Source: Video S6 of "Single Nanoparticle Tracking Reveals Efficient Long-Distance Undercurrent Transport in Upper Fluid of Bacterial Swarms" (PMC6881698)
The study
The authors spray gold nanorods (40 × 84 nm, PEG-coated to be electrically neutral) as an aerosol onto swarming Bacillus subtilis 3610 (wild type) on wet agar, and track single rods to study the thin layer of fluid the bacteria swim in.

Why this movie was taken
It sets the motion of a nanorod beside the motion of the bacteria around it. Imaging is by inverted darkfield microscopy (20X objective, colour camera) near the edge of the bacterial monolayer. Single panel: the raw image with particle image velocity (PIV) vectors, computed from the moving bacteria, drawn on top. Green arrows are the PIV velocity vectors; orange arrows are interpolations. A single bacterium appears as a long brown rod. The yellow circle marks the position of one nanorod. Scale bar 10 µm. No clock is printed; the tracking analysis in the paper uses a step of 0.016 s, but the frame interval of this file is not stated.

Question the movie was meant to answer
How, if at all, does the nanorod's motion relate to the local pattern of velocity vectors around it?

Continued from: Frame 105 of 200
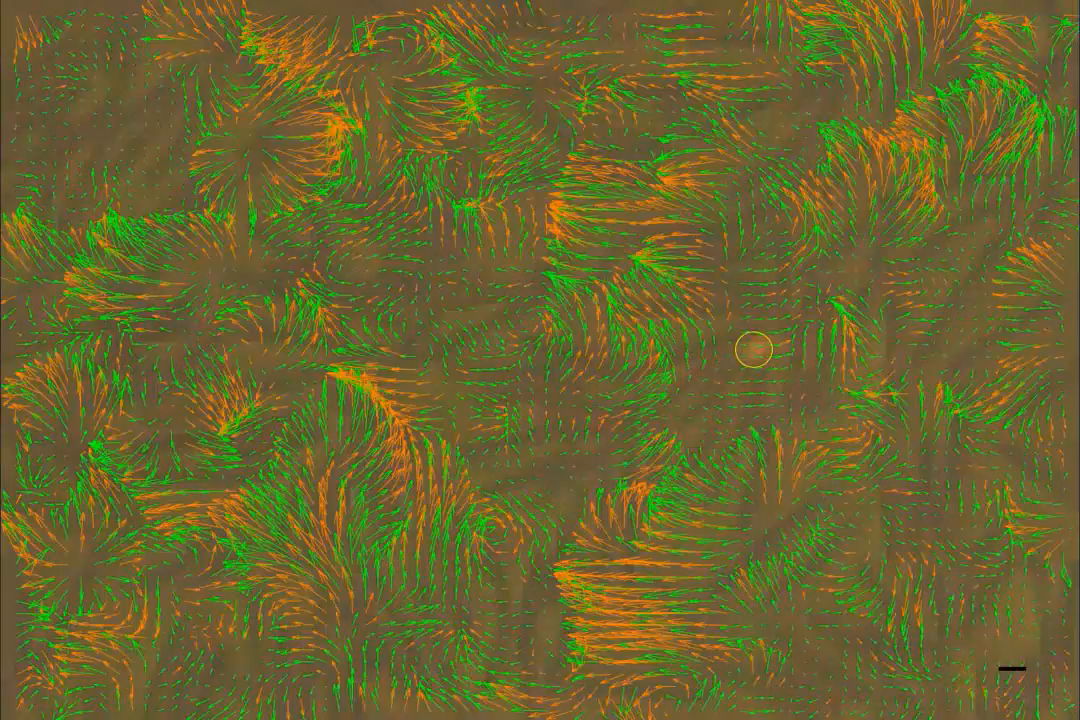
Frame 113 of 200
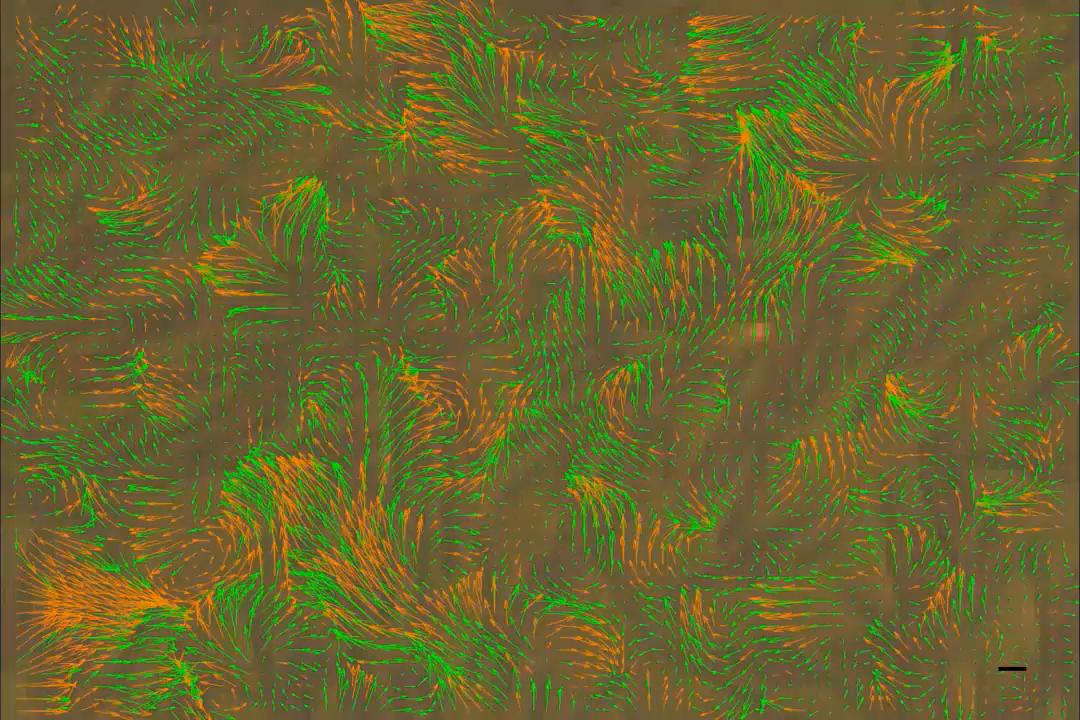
The nanorod leaves its quiet pocket, though only slowly. Over eight frames it ends about 7 µm from its start: it shifts a few micrometres forward along the vectors at its position, then partly back and across as they turn, and settles into a creep of about 1 µm per frame. That relocation argues against firm, lasting attachment to the agar, although weak tethering or a nudge from a cell remains possible.

A strong cell stream approaches and borders the rod around mid-interval, when the rod makes its largest shift, then gives way to shorter vectors. The rod stays at the stream's edge, where the vectors are weaker than inside it but mostly point the way it creeps. Nearby flagella therefore probably move it again, and its slowness fits its place at the margin of the flow.

Far away, the persistent patch breaks into fans, rebuilds as an arch and then an oblique stream, while a separate strong stream grows beside it. So collective activity can outlast any one alignment, probably as rafts repeatedly split and realign.

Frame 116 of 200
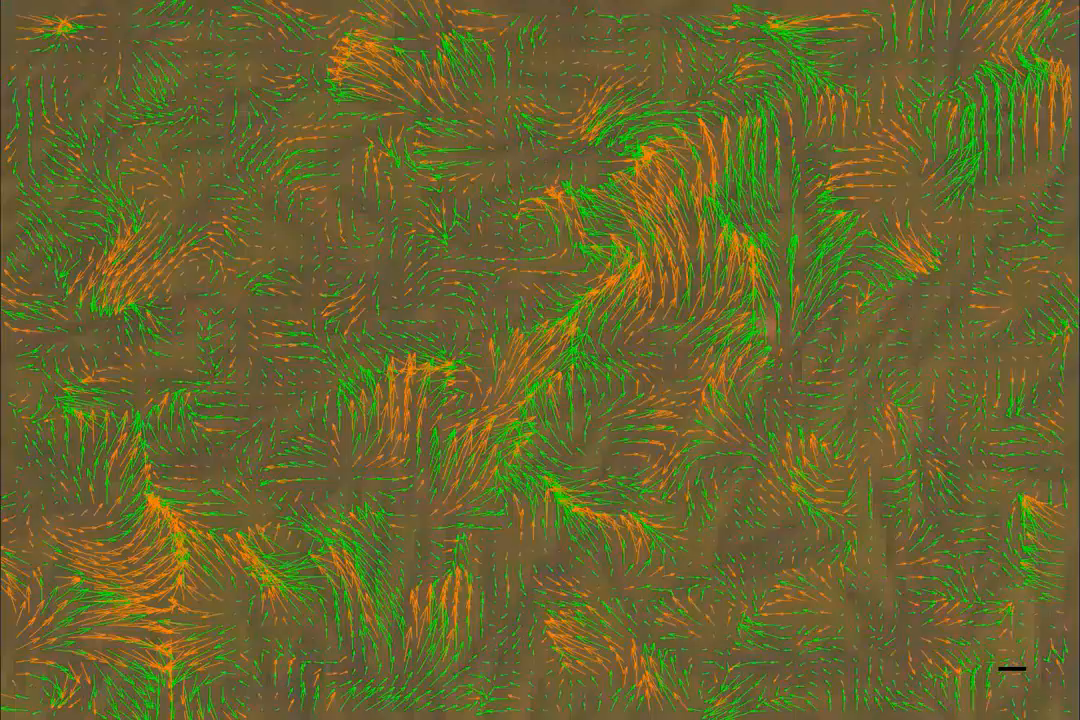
The nanorod keeps creeping along the edge of an active stream. It ends about 3 to 5 µm from where it began, moving mostly in small steps as a cell stream forms beside it. By the end that activity has grown into a strong arching stream tens of micrometres wide, with the rod at its edge among shorter vectors that mostly point the way it creeps.

This fits a rod pushed by the cells at its own position, weakly because the strong part of the stream lies beside it and not over it. The extra movement further weakens the case for firm sticking. Over so short a track, a cell contact would look similar. Whether the rod now joins this stream will be a useful test.

Far away, the large oblique stream is gone within a frame, while the active patch beside it persists and reorganises until its vectors meet along a narrow seam. Rafts may be colliding and turning there, although PIV error could sharpen such a seam.

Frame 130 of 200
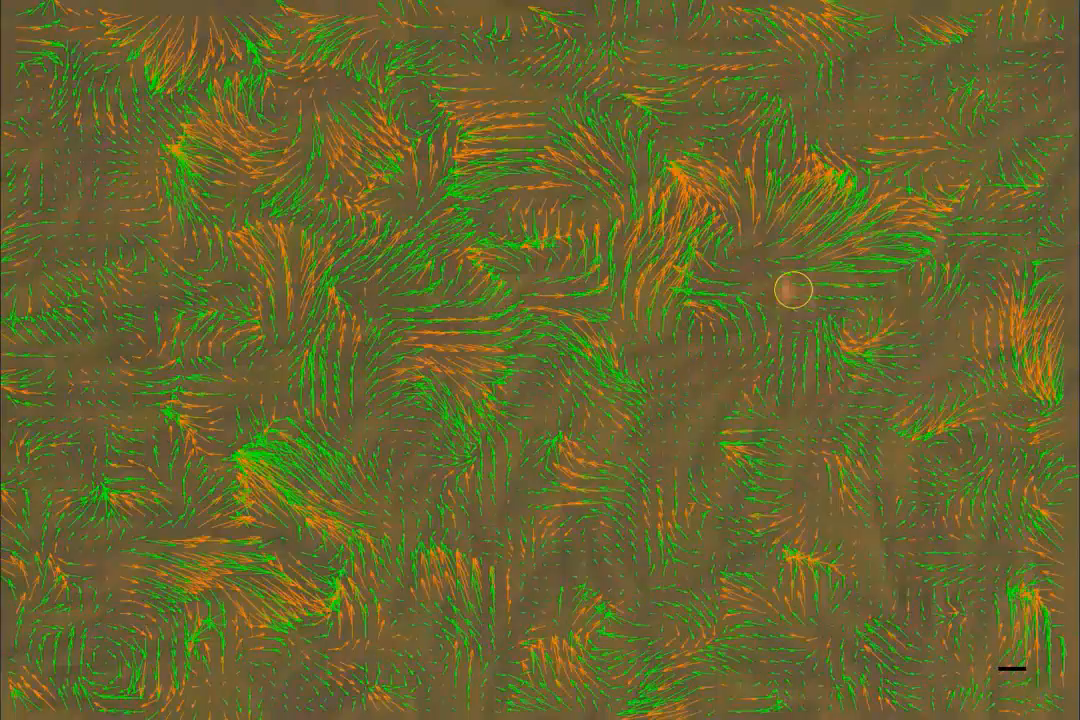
The current carrying the nanorod restarts, though weakly. After its stall the rod drifts about 20 µm over nine frames, fastest near the middle at roughly 4 µm per frame, then turns by more than a quarter-turn and creeps on at about 2 µm per frame. This renewed drift makes lasting attachment unlikely.

The stream I proposed as a test stays beside the rod, changing shape, through most of that drift, and the rod moves roughly along many of its long upright vectors. The turn comes as the stream breaks up. So nearby flagellar drive probably contributed here, though the rod stays near the stream's edge and is not swept along inside it. Later a broad fan forms beside the rod while its own spot stays in weak vectors, so it probably still lies where opposing flows nearly cancel.

Far away, the long-lived patch decays into weak, mixed motion, then new streams and a closed whirl appear in that region. Collective drive there is therefore intermittent, as rafts lose and regain alignment.

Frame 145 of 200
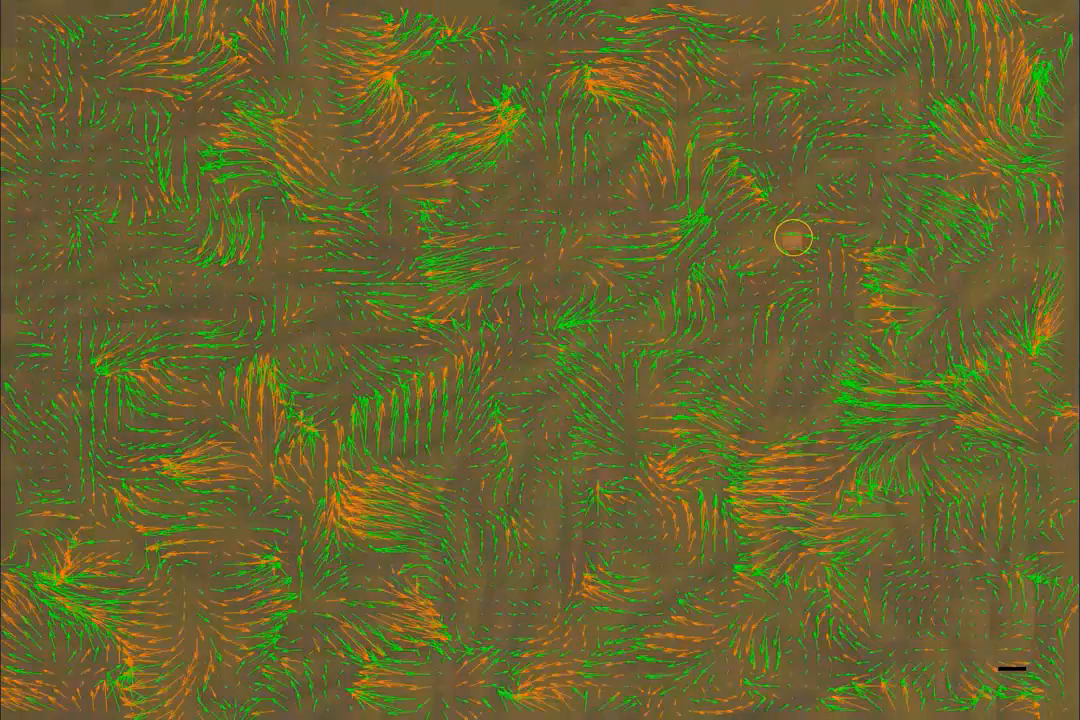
The fluid keeps carrying the nanorod, but weakly and along a curve. The rod drifts about 7 µm sideways over five frames, turns by roughly a quarter-turn and moves 11 to 12 µm at about 2 µm per frame. It then bends further the same way before almost stopping. The path sweeps clockwise, which a weak, broader whirl or a slowly turning sum of many flagellar flows could produce; Brownian steps alone would be less orderly.

The cells beside it match the later part better than the start. During the sideways drift, many nearby vectors run across its path, so local motion does not explain that leg. Then long upright vectors at its position, followed by an oblique band, lie roughly along its next headings as it speeds up, and it slows as its surroundings fall to weak vectors. Nearby flagella therefore probably both steer and pace it once their motion is coherent, while the mismatch at the start may reflect the rod's depth, cell contact or PIV error.

Far away, the closed whirl disperses, and two strong streams meet at a seam that soon disappears, as rafts probably collide and realign.

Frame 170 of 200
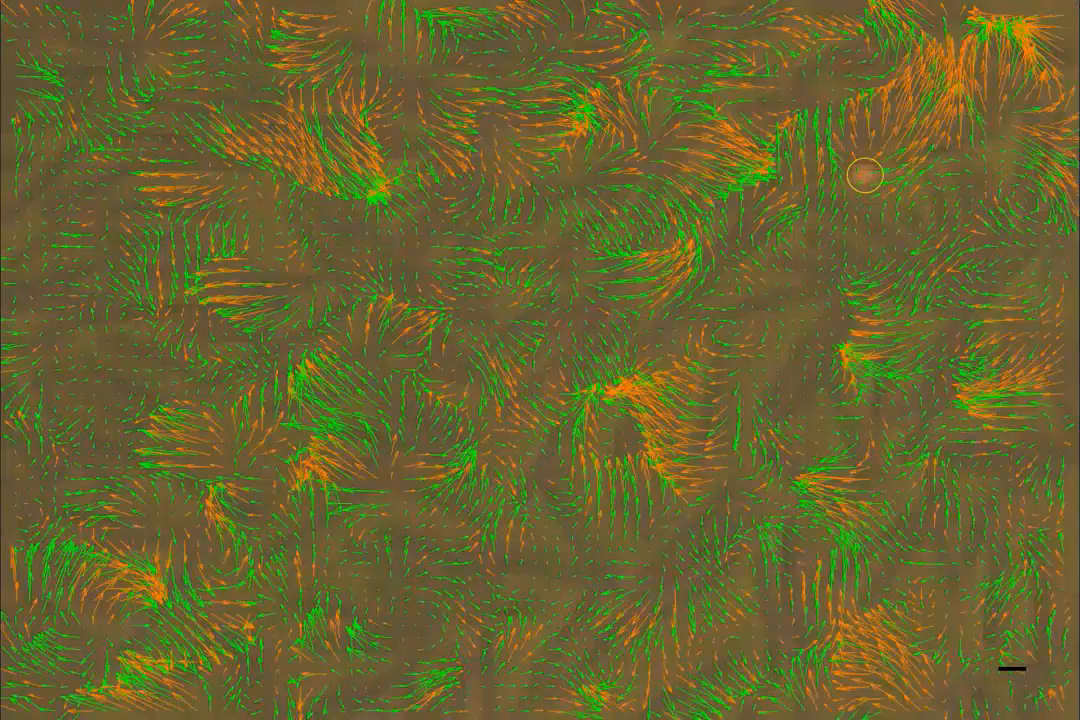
The fluid gives the nanorod another push, and the rod then changes heading with the cells around it. It moves about 20 µm in the first eight frames, at 2 to 3 µm per frame, then slows to 1 to 2. It bends counter-clockwise, turns back the other way around mid-interval as a straight stream passes over it, and finally slows to about 1 µm per frame. So the clockwise sweep I described earlier probably was not one stable whirl.

Strong converging streams cover the rod as it first speeds up, weaker oblique vectors surround it as it bends, and the passing stream points along its next leg. Over the interval the nearest vectors lie within a right angle of its heading in about nine frames of ten, and they are longest when it is fastest. Nearby flagellar flow therefore probably sets both direction and pace. Strong fans that spread beside the rod without covering it have little effect.

Elsewhere, a broad stream breaks into fans and rebuilds as a horseshoe around a quiet core. Its vectors converge rather than clearly circulate, so rafts may be meeting there, although PIV error is possible.

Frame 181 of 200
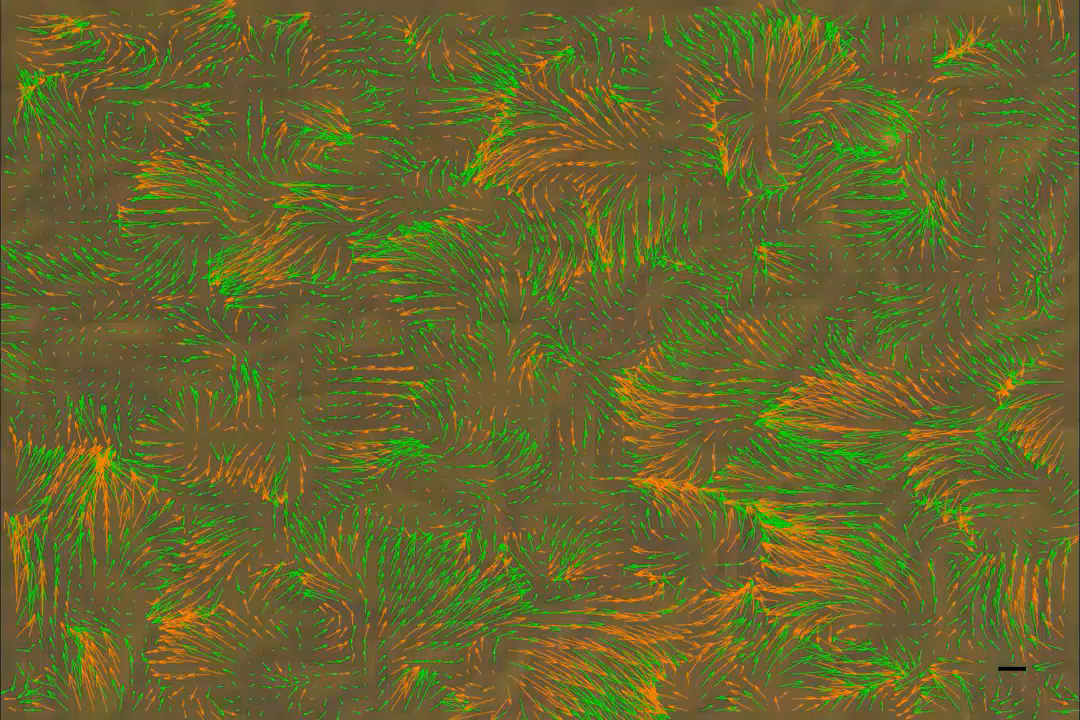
The nanorod picks up speed again, but for once the cells beside it do not point the way it goes. It creeps at about 1 µm per frame for the first seven frames, with a small wobble back, then covers roughly 11 µm in the last four; its net shift is about 16 µm. Late in the interval the nearest vectors are long but run well across its heading, and over the whole interval they agree with its direction barely more often than chance.

Something other than the local pattern must therefore add to the push. A broader current, contact with a cell or a different depth could do so, and PIV error is possible where vectors meet at several angles.

The horseshoe disperses within two frames, and mostly small, mixed streams follow. In the final frame the vectors lengthen across much of the swarm, but activity was ordinary just before, when the rod had already sped up. A one-frame surge everywhere could come from a longer gap between recorded frames as easily as from many rafts aligning at once.

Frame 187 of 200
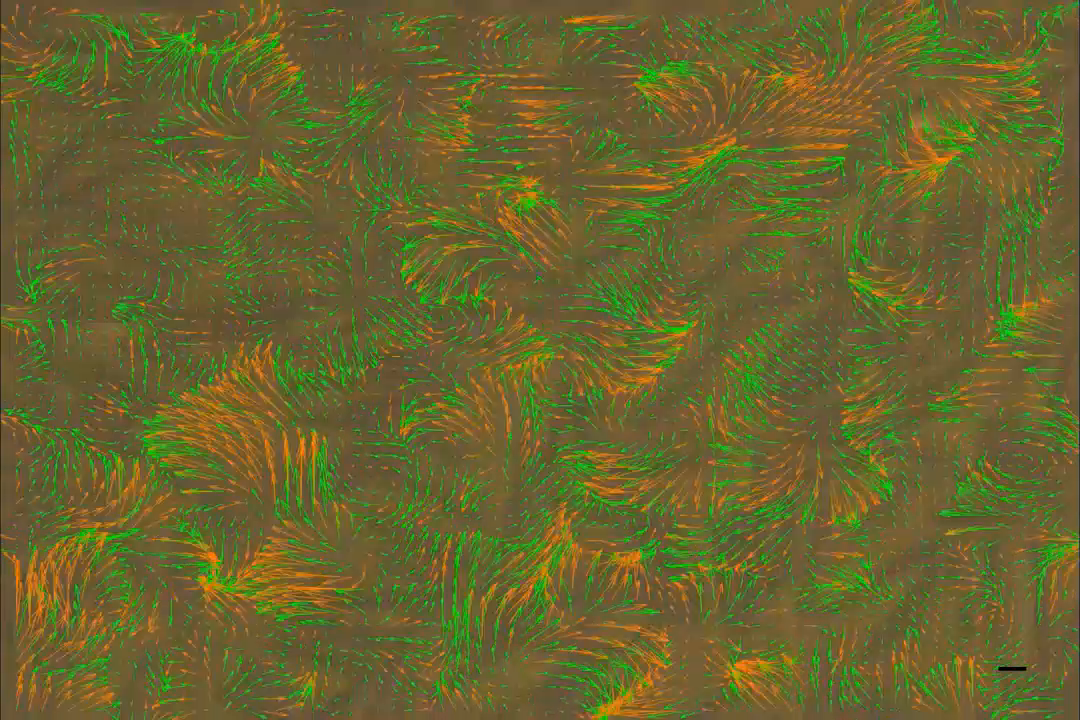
The fluid still carries the nanorod at a modest pace, only loosely in line with the cells beside it. The rod moves about 14 µm, averaging 2 to 3 µm per frame, and keeps moving to the end. Strong motion recurs around it in most frames, fanning and reorienting into an oblique stream, and many of these long vectors cross the rod's path at a steep angle before its heading swings partly toward them.

The broad streams of the last frame break into smaller fans within a frame or two, and the rod drifts on without them, so a swarm-wide alignment is not needed to move it. Probably nearby flagella help sustain the push, but here their visible direction is a poor guide to the rod's. The rod may lie at a different depth, where the fluid adds up cells from a wider area, or PIV may be failing where streams meet.

Elsewhere, an upright stream forms, tilts and disperses, and a new curved stream arises in another part of the monolayer, so collective drive moves between patches.

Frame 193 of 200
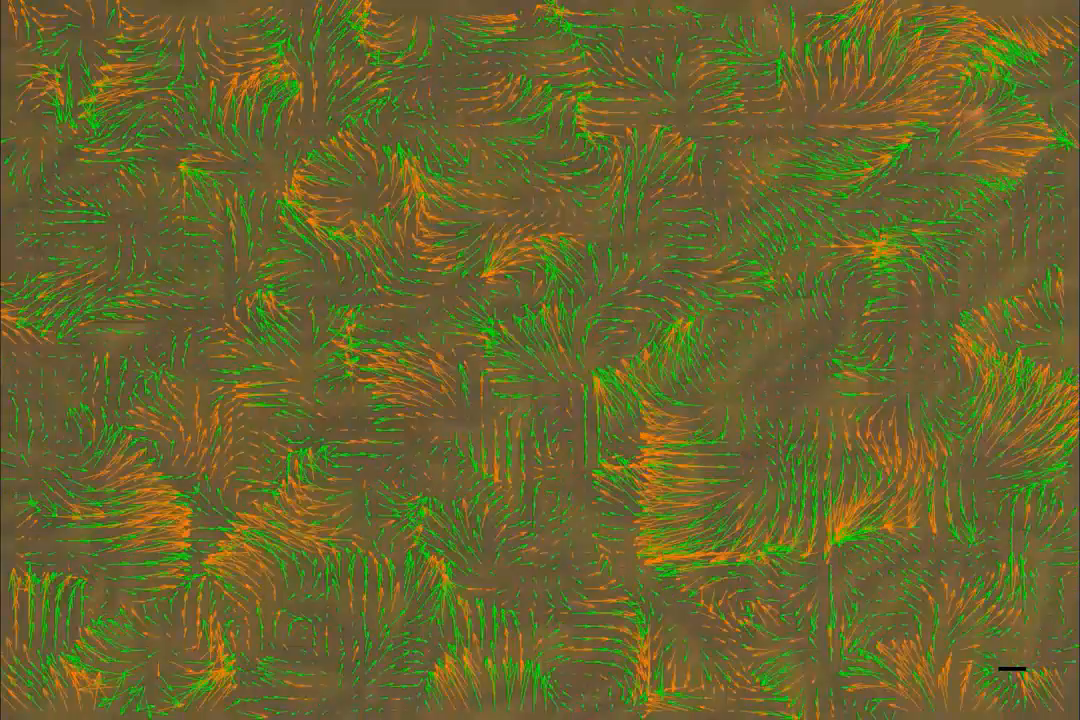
The fluid carries the nanorod on in a nearly straight line, and the cells beside it again agree with its heading. The rod moves roughly 20 µm in six frames, about 3 µm per frame. Strong cell motion recurs around it: its vectors converge, fan and finally form a broad arch, but averaged within about 13 µm they stay within a right angle of the rod's heading in every frame, and they are longer than at most earlier times. Nearby flagella therefore probably supply much of the push again, while fluid shared by many cells smooths over the differences between neighbouring vectors.

Elsewhere, a region of weak vectors tens of micrometres wide persists, bordered by a strong patch that fades and rebuilds at nearly the same place. Cells there may be sparser, jammed or simply poorly tracked by PIV; the patch's unnaturally straight final edge favours some PIV error. Persistent contrasts in activity like this could help sustain slower currents, but nothing here links this one to the rod.

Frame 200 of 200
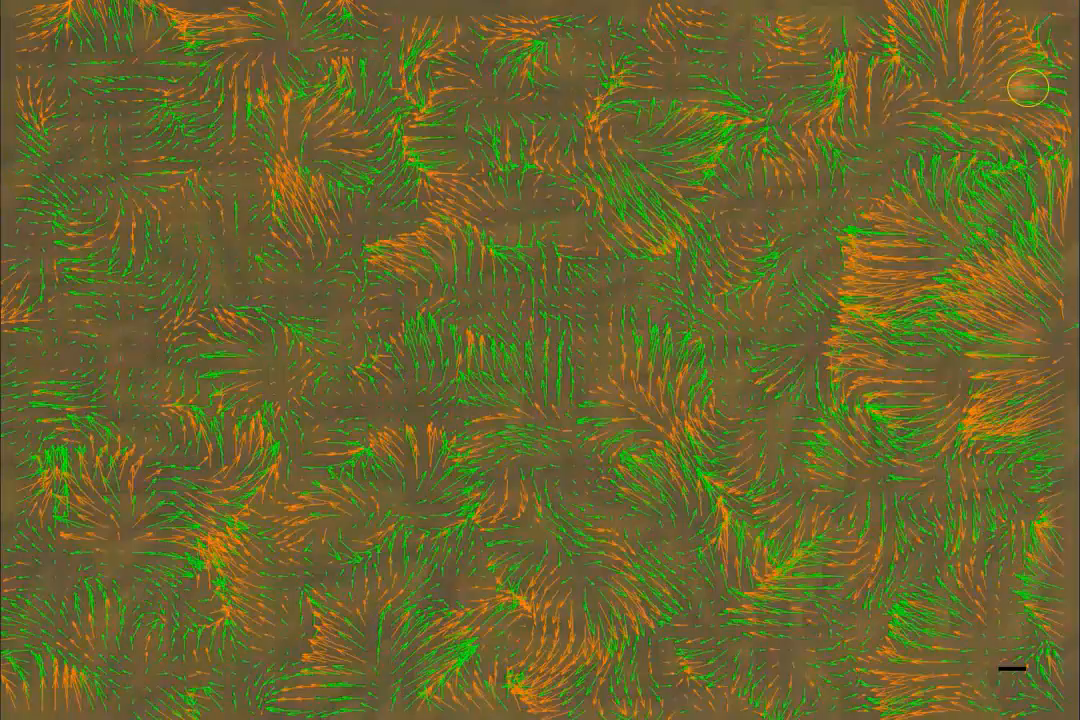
The fluid carries the nanorod on almost the same heading to the end, with no reversal. The rod moves about 20 µm in seven frames, at 3 to 4 µm per frame at first and closer to 2 later. Beside it, the cells shift from an arched stream to upright streams and then a spreading fan, yet the nearest vectors, on average, point within a right angle of its heading in every frame. A strong patch roughly 80 µm across builds some tens of micrometres away in the last frames without speeding the rod up, as expected if the cells close by matter most. The straight-edged patch of the last interval is gone within a frame, which supports PIV error there.

Over the whole movie, the rod mostly goes the way of the cells within about 13 µm, runs where their motion is strong and stalls where it is weak, with a few exceptions. Probably their flagella drive the fluid that carries it, while distant streams have little effect. Depth, slow film flow, cell contact and the rod's own contribution to the nearest vectors remain unresolved with one track.

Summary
Flagella drive *B. subtilis* cells through a thin fluid film, where contact and flow align neighbours into rafts and whirls. No clock is printed, so times are frame numbers. Throughout, cell streams formed, split and realigned, mostly within a few frames, though one distant patch stayed more active than average while changing orientation (about 74–113). The passive nanorod reversed early together with its neighbours (1–11), ran nearly straight (11–58), slowed with only a gentle bend (58–67) and ran on along the same heading (67–87). It slowed and curved clockwise (87–96), nearly stalled (96–105), crept along the edge of a stream (105–116), and drifted weakly along changing curves (116–170). From about 177 it mostly moved steadily until the end. Its net displacement was roughly 390 µm. Since inertia is negligible, something pushed it throughout its drift. Probably flagella near the rod drive the fluid that carries it, and successive rafts keep the push going after each one breaks up, which could carry secreted molecules beyond any one raft.

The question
The nanorod's motion is clearly related to the local vectors. Averaged within about 13 µm, they pointed within a right angle of its heading in about nine frames of ten, typically within 30 degrees, whereas vectors in random patches showed no such bias. Its speed also rose and fell with their length (correlation about 0.7 over five-frame averages): it ran in strong aligned motion (11–58) and stalled where vectors were weak and changeable (96–105). Part of the match is a direction shared by the rod and its surroundings for long periods, since vectors from mismatched times agree less well but still agree. Beyond about 13 µm the vectors shared the general heading but did not track its turns, so large neighbouring streams had little effect (193–200). The link failed at times (131–135, 170–187). It is a correlation: the rod's own image may feed into the nearest vectors, and one rod at unknown depth, an unstated frame interval and many interpolated vectors leave the mechanism open.

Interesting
First, the rod stalled in a quiet pocket while strong patches surrounded it (96–105), then left along the edge of a stream. Such pockets may trap particles where opposing flows cancel. Fairly sure of the pattern, unsure of the cause. Many rods tracked at known depths should stall together in such pockets; transient sticking would stop single rods.

Second, the rod moved across long nearby vectors for a while (170–187). It may have changed depth, touched a cell, or met a place where PIV failed. Low confidence. Tracking its height while imaging the cells would separate these.

Third, vectors often fan from a point or meet at seams (105, 170, 200), which steady flow of a crowded monolayer should not sustain, and their length can surge across the field for one frame (181). Cells might turn, tumble or leave the plane, but PIV error or uneven frame gaps are at least as likely. Tracking sparsely labelled fluorescent cells in three dimensions, at a known frame rate, would decide.

